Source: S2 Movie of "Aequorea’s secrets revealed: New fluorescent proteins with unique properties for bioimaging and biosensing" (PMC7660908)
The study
The authors sequence mRNA from two Aequorea jellyfish species, clone the fluorescent proteins and chromoproteins they find, and characterise them as purified proteins and in mammalian cells. One is mAvicFP1, a green fluorescent protein from A. victoria carrying two introduced mutations (F64L and A206K).

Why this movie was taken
It is part of testing mAvicFP1 as a tag in living cells. A human U2-OS cell transiently expresses mAvicFP1 fused to LifeAct, a peptide that binds filamentous actin, so the grey signal reports LifeAct-labelled actin. No drug or other treatment is described. Single-channel confocal imaging, 488-nm excitation, 63x oil objective, 37°C; one panel. Images 4.6 s apart for about 4 h 35 min; the printed clock is hours:minutes (00:00 to 04:34). Playback is stated as 100 frames per second. Scale bar given as 5 mm in the caption, almost certainly meaning 5 µm.

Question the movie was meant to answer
When mAvicFP1 is fused to LifeAct, where is the signal in a living cell, and how does it change over time?

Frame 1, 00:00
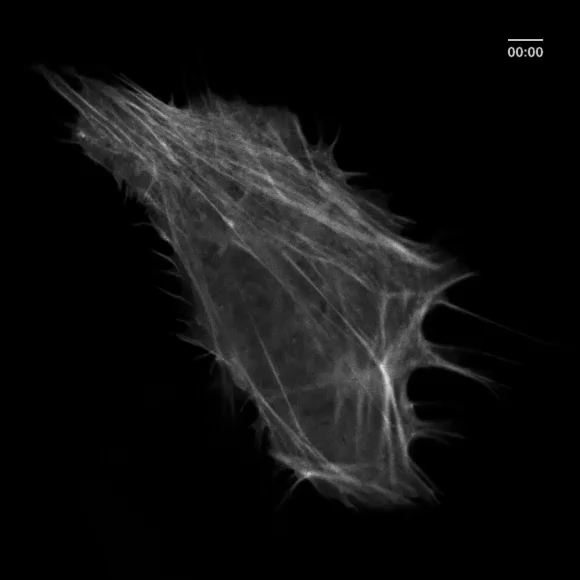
This U2-OS cell, derived from a human osteosarcoma, is spread on its substrate and appears to be pulling against it, with much of its actin organised into long bundles. In cells like this, stress fibres are actin bundles crosslinked by α-actinin and contracted by myosin II, usually anchored at focal adhesions; at the edge, new polymerisation drives protrusions. LifeAct binds filaments weakly and exchanges quickly, so mAvicFP1-LifeAct should follow actin as it is rebuilt, without showing myosin or adhesions directly. The movie tests whether the tag labels these structures faithfully and whether they keep remodelling over hours.

The probe already marks distinct filaments: dense, roughly parallel stress fibres run along one flank and the cell's long axis, while sparser cables border the opposite side. Several cables meet at a bright node near the concave margin, which probably gathers tension from different directions. There the edge bows inward between tapering, actin-filled extensions, as expected when a contractile cortex is held at a few attachment points; these may be retraction fibres, but one frame cannot show whether the edge withdrew. Short filopodia-like spikes fringe other margins. The dimmer, fibre-poor interior probably includes the nuclear region, its haze coming from unbound probe and fine or out-of-focus actin.

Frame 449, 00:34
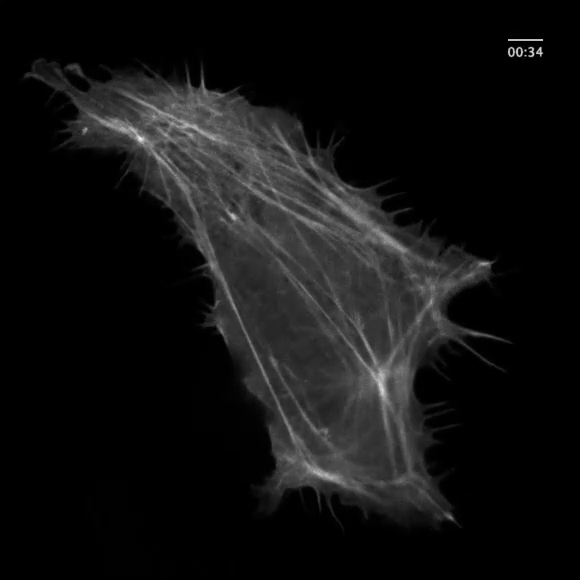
The cell is rebuilding its contractile network by merging and shedding bundles while its overall shape persists. Along the flank opposite the dense array, several parallel fibres draw together into one straight, brighter cable. The margin beside it pulls inward and loses most of its spikes in the last few minutes, probably as myosin II tension outweighs weakening adhesions. At the narrow end, the even fibre array thins and its bundles converge on a few bright foci. A bundle that brightened at the edge by 00:11 ends up inside the cell as new spiky lamella grows past it, and small ruffling protrusions appear at the tip.

The concave margin advances instead of withdrawing, and its longest thin fibres shorten or vanish, so those fibres do not mark ongoing retraction. The cable node endures, so it is stable over half an hour. Inside, a long fibre that ran through a bright spot parts just beyond it at about 00:17, and by 00:26 its free end has drawn back roughly 4 µm (taking the bar as 5 µm) to form a clump, as expected when a tensed bundle breaks or loses an anchor. A second clump gathers on a fibre near the wide end from about 00:20. mAvicFP1-LifeAct follows this remodelling without obvious fading.

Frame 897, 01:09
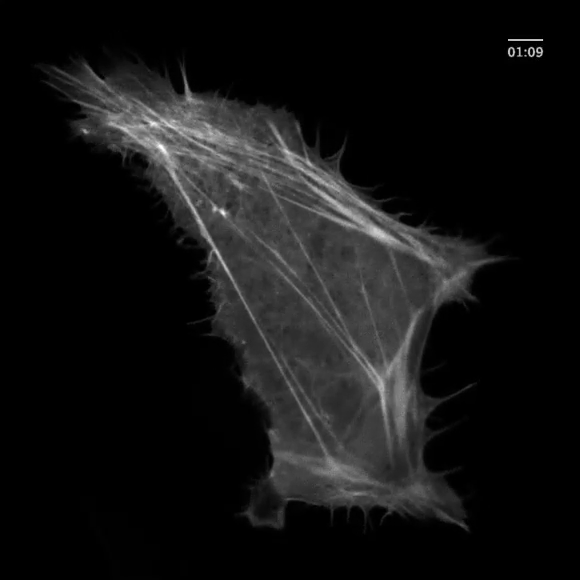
The cell is concentrating its contractile actin into fewer, straighter cables, mostly along its borders. Along the dense flank, the bundles draw together and the finer fibres beside them thin out, leaving a clearer interior. The long cable opposite loses its bend and its far end slides inward along the transverse bundle, while the margin beside it stays largely in place. Its straightness suggests tension between movable anchors rather than being pulled in with the edge; myosin II shortening and adhesion turnover probably drive this.

The narrow tip trades its ruffling lobes for a fan of straight bundles by about 00:57, perhaps attached to new adhesions. The concave margin simplifies: the extension that split it is drawn into the far corner by about 01:02, so two bays become one long arc, while the node behind it persists and gathers a broad band of fibres. In U2-OS cells, such inward arcs carry myosin II and their radius grows with the distance they span (PMC8391736). After 01:03 a small flap protrudes at the wide end's corner.

The upper clump, left by a released fibre end, brightens and by about 01:08 lies on a straight fibre again, so the recoiled actin has probably been relinked and put back under load.

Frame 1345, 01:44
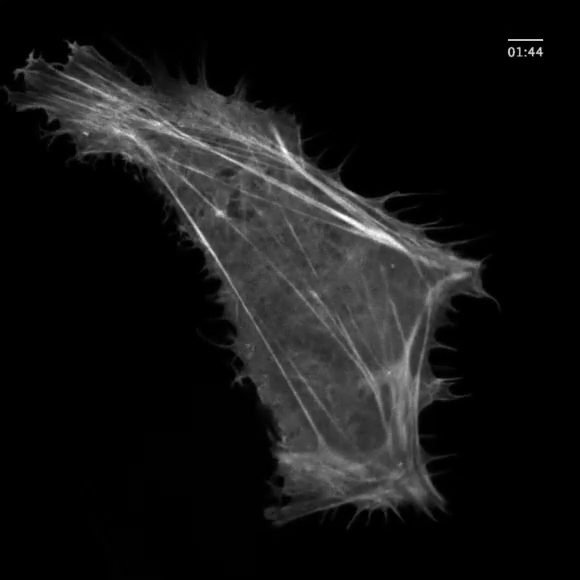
The cell is now extending toward its narrow end. The straight bundles that fanned out there at 01:09 become the ribs of a lamella: by 01:15 its edge bows inward between their tips, and it then broadens and advances to 01:44. New actin polymerisation probably fills in between adhesions at the bundle ends. At the wide end, a flap at one corner comes and goes around 01:15, that corner then draws back, and the opposite flap narrows to a bundle-edged tail. This suggests growing polarity, but not yet clear migration.

Along the dense flank, separate bundles merge into a thick, bright cable aligned with the tip, probably strengthened by myosin II tension. The concave-margin node, so far persistent, loosens into a diffuse patch as its fibres separate. The upper clump now clearly has a fibre on both sides, so it works as a junction. A second bright focus, on a fibre leading to the concave band, holds still until about 01:32 and then slides some 3–4 µm toward that side by 01:44, as if pulled by the segment ahead of it. Dark bodies beside the upper clump, at least one of them there since the start, become several; they are probably vacuoles or organelles excluding the probe.

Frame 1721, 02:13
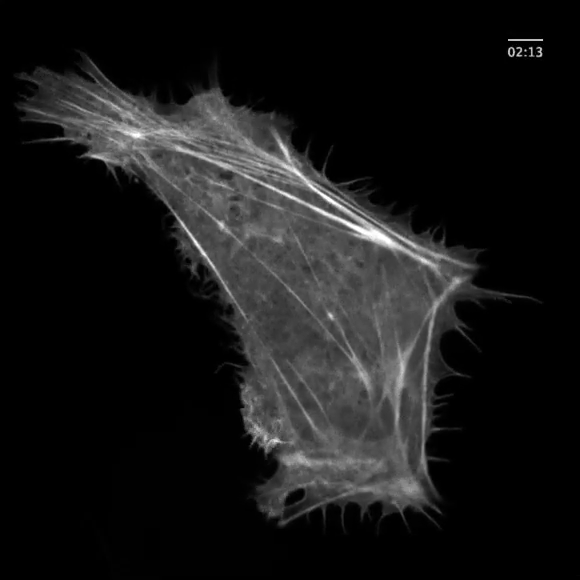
The cell's push toward its narrow end has stalled. The tip draws back slightly and its ribs gather onto a bright focus at its base, distinct by about 01:54 and still there at 02:13. This hub also joins the flank bundles, now spread into several parallel fibres, so contractile tension from the tip and flank probably meets there.

At the wide end the tail re-spreads into a lobe that encloses a persistent gap, and by 02:08–02:13 the margin just above it protrudes as a bright ruffle. Earlier signs of growing polarity now look weaker. The long cable nearby fades midway, leaving two offset segments by 02:13; disassembly or re-anchoring could cause this, and lower tension might help the edge protrude, but the order does not prove it. Curled, spiky protrusions also multiply along this border.

The concave margin loses most of its fibre band, keeping a smooth edge cable and a slender inner bundle. At its upper corner a thin spike lengthens outward, more like a filopodium than a retraction fibre. The interior focus that had been sliding toward this margin stops by about 02:00, so its two sides have probably come into balance.

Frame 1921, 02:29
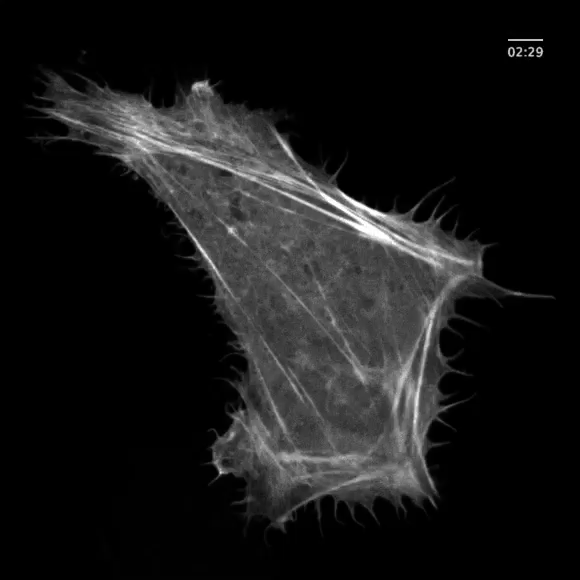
The cell rebuilds the wide-end border where its long cable had parted. By about 02:18 a fibre links the upper segment back toward the transverse bundle, while the inner fibre persists beside it; this favours re-anchoring over simple disassembly. The bright ruffle on that margin collapses by 02:18 instead of becoming lasting lamella. The gap below it closes by 02:16, the sheet around it fills in, and from 02:24 a new spiky lobe pushes out from the same border, so protrusion here is episodic, probably driven by brief bursts of actin polymerisation.

The narrow tip keeps withdrawing: a curled flap on its edge folds up and disappears, and the tip narrows. Its bright hub loosens after 02:18 into nearly straight bundles running through from the flank, so that hub was temporary.

At the concave margin, the inner bundle draws close to the edge cable, probably re-forming a shared tension-bearing band. Inside, the upper junction, almost stationary for two hours, has begun to slide toward this side, by about 2 µm. The focus farther along the fibre keeps its place but thins to a streak by 02:29, partly perhaps through a slight focus change.

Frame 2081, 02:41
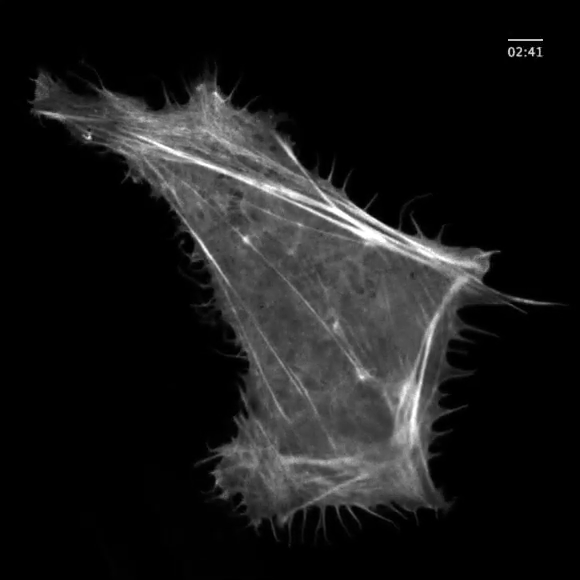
The cell is gathering its contractile actin into fewer cables while protrusion restarts at both ends. At the concave margin, the inner bundle and edge cable draw together into a thick, bright band by 02:39–02:41, which supports the earlier idea that they were re-forming a shared one. Flank fibres also pack closer, two bundles joining into one straight cable; lateral fusion of this kind, known for actin arcs in U2-OS cells, yields thicker contractile bundles (PMC4714978).

The narrow tip stops withdrawing: from about 02:33 its frayed spikes give way to a small sheet, whose edge brightens around 02:35–02:37, probably as a ruffle, before flattening. Beside it a bright curl appears by 02:36 and settles into a compact focus, where a similar one sat early in the movie. The knob on the nearby border becomes a spiky, fibre-filled peak.

At the wide end, the new lobe first shrinks to a stub by 02:33, then spreads again into a meshwork joined to the tail, another protrusive cycle.

Inside, the thinned focus sharpens again in place, and the frayed fibre end nearest the concave side condenses into a new lower junction. The upper junction slides about 2 µm nearer to it, so the line between them shortens, probably under myosin II tension.

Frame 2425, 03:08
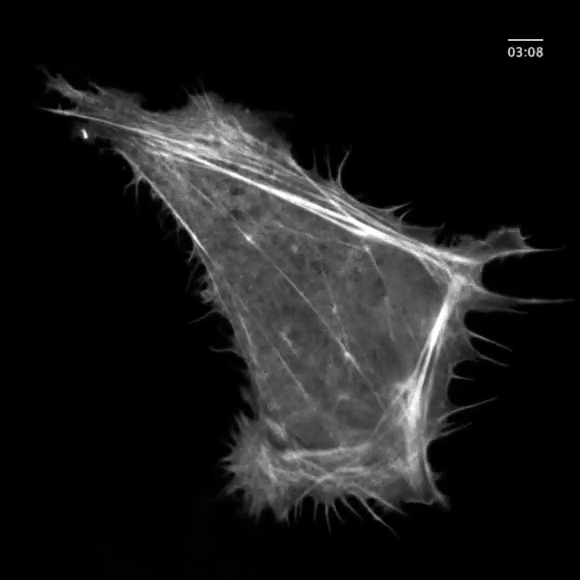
The cell is shifting tension onto its far corner, where the flank cable and the concave-margin band now meet. The band brightens and tightens, and from about 02:54 curved fibres link it to the flank, forming a nearly continuous contractile border. Beyond this corner, a second spike lengthens by 02:54, then a small lamellar flap spreads along it from 02:59; the spike probably served as a scaffold for branched actin growth.

The narrow tip's sheet widens until 02:54, then collapses into frayed spikes around a straight bundle, probably a retraction fibre. The neighbouring hump does the opposite, with a smooth lamella spreading past its spikes by 03:08.

Inside, the lower junction slides toward the upper one while a fibre beyond it persists toward the concave band, so one segment shortens, probably through myosin II, as the other lengthens. The persistent foci favour stable junctions. Fibres along the opposite border thin and break into short pieces, suggesting disassembly there.

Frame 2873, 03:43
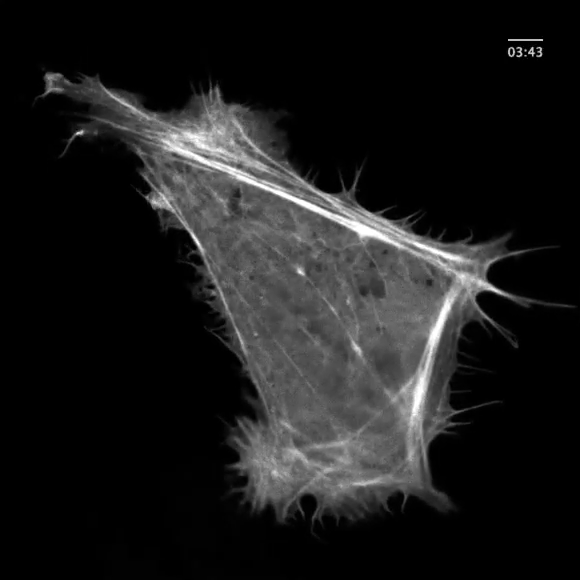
The cell keeps its contractile frame of border cables while redistributing tension inside it. The upper interior junction creeps at first, then slides toward the lower one, fastest after about 03:30, when it covers nearly 5 µm in 12 minutes. The fibre between them shortens from about 22 to 14 µm, while the stretch behind the upper junction lengthens and fades. Myosin II probably shortens one side as the other yields, through stretching or a weakening anchor. The lower junction moves much less, so these junctions are mobile links, not fixed anchors.

The thinned opposite border regains a bright, continuous cable by 03:43, so its earlier disassembly was part of turnover, not lasting loss. The transverse bundle at the wide end loosens into a finer mesh.

Protrusion stays brief and local: the far corner's flap shrinks back along its spike, and beside the narrow tip a ruffle spreads by 03:20, then collapses into a thread by 03:31. A cluster of dark bodies inside the far corner, faint before, darkens from about 03:20 and persists, probably vacuoles excluding the probe.

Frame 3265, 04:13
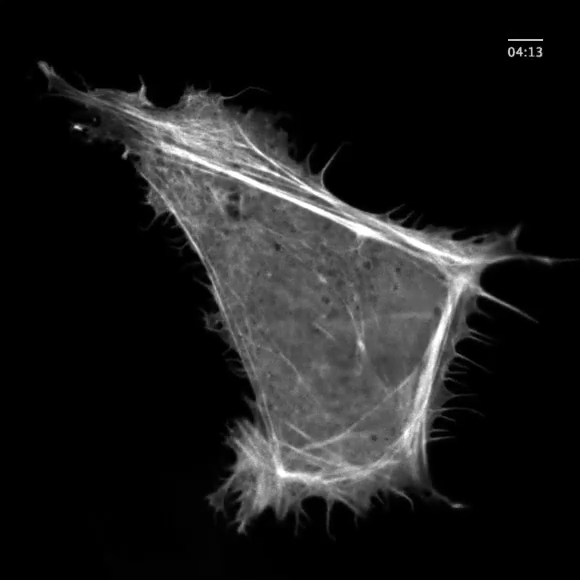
The cell closes its contractile frame across the wide end. An actin focus brightens at that end's corner by 03:48–03:53, an arc of fibres extends from it by 03:58, and by 04:13 the arc is a strong, curved cable joining the opposite border's cable to the concave-margin band. The focus precedes the cable, so it is probably a newly loaded anchorage around which the loosened mesh is bundled by myosin II and crosslinkers; adhesions are not labelled.

Tension inside may fall as the frame strengthens. The upper junction closes to about 11 µm from the lower one by about 04:04, then stops and dims by 04:13, and the fibre beyond the lower junction fades, so these links may be partly dismantled or unloaded.

Outside the frame, spikes multiply along the concave margin, and two far-corner spikes zip together from their bases between 04:00 and 04:07. The narrow tip thins to a thread as its sides draw in, while its end reaches slightly farther out by about 04:00 and then roughly holds, so this is narrowing rather than withdrawal of the tip. Dark bodies near the far corner shift and regroup within minutes, which suits mobile vesicles better than fixed vacuoles.

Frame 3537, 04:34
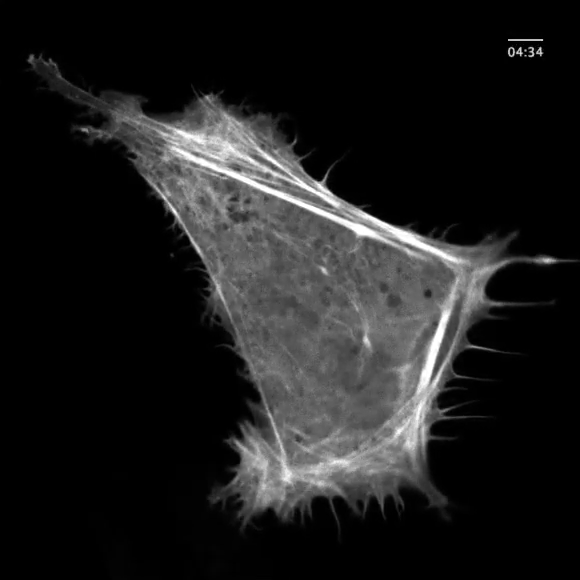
The cell loosens parts of its contractile frame while keeping the overall outline. Along the concave margin, the thick band splits by 04:24 into a bright inner cable and a thinner edge cable with a widening gap. The inner cable fades where it met the far corner, so load is probably being shared or re-anchored there. The wide-end arc softens into a broader mesh and its corner focus dims after about 04:24. A separate diagonal fibre, which crossed the wide end to the concave band, is gone by about 04:22, but the arc itself still runs into that band at 04:34, so the frame loosens there without opening. The opposite border does the reverse, merging paired fibres into one cable.

The narrow thread spreads a small spiky sheet from about 04:15, widest at 04:20–04:27, then narrows again with its end 1–2 µm farther out, so the thread is an active extension. Flank bundles now reach the neighbouring hump's apex after a brief ruffle at 04:27.

The upper junction brightens again and drifts about 1 µm back from the lower one, so the links between them are not simply being dismantled. To the end, mAvicFP1-LifeAct still resolves fine, changing actin structures.

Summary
A spread U2-OS cell stays anchored at a few corners while continually rebuilding the actin between them. Stress fibres probably carry myosin II tension between adhesions, while polymerisation drives protrusion at the edge; neither myosin nor adhesions are labelled here.

At 00:00 many separate fibres fill the flank and cross the interior. One parts at about 00:17 and its end recoils. The rest merge and straighten, and by 01:02 the concave margin's two bays have become one arc. The narrow end extends until about 01:44, stalls, withdraws by 02:29 and is shortest near 03:28; it then reaches out again as a thread that spreads a small sheet from about 04:15. Protrusions elsewhere are also brief, so no sustained migration develops and the cell's area stays within about 6%.

The concave-margin fibres thin by 02:13, then form a strong band by 02:41–03:08. Border cables frame the cell by 03:43, and an arc strengthens across the wide end by 04:13. By 04:34 the concave band has split and the arc has loosened but still joins it. Inside, two bright junctions draw together as most long interior fibres fade.

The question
MAvicFP1-LifeAct marks straight bundles that look like stress fibres, curved border cables, interior junctions, fine spikes and protruding sheets, above a diffuse cytoplasmic haze. Over time the fibre signal moves outward: about two thirds of it lies within 4 µm of the edge at the start and three quarters at the end, while the share deep in the cell falls from about 11% to 4%.

The probe does not fade. Whole-cell signal rises by about 80% and the haze nearly doubles, most simply through continued expression and maturation outpacing bleaching, so the movie does not measure photostability. Bright and dim changes have to be read against this rise.

The movie answers where the signal lies and how it changes clearly for this cell. It answers only partly whether the tag is faithful: there is no second actin marker or untagged control, and the haze probably mixes unbound probe with fine or out-of-focus actin. LifeAct competes with cofilin and myosin for filaments (PMC7717565), and in other cells more of it gives longer, thicker stress fibres (PMC6397297), so the rising dose could itself favour thick cables.

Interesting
1. The far corner and the concave side's wide-end corner stay within a few micrometres of their places from 00:00 to 04:34 while the cables between them are replaced. Long-lived adhesion regions may set the shape and direct tension; moderately sure. Image paxillin and myosin II, measure traction, and cut single cables by laser.

2. The upper junction hardly moves for two hours, then slides from about 02:10; the junctions close from about 26 µm at 02:41 to 11 µm by 04:04, and by 04:34 curled fine fibres surround the upper one. They may be mobile links between contractile bundles, the curls suggesting slack; an adhesion or actin aster is possible. Sure of the motion, unsure of the identity. Image α-actinin, myosin II and vinculin in three dimensions, and test blebbistatin.

3. Dark, probe-excluding bodies are present from 00:00 beside the upper junction; others near the far corner darken from about 03:20 and regroup within minutes. They could be macropinosomes from ruffles or other vacuoles; their presence at the start argues against light stress as the only cause. Low confidence. Add fluorescent dextran and a lysosomal dye, and compare lower light doses with unlabelled cells.

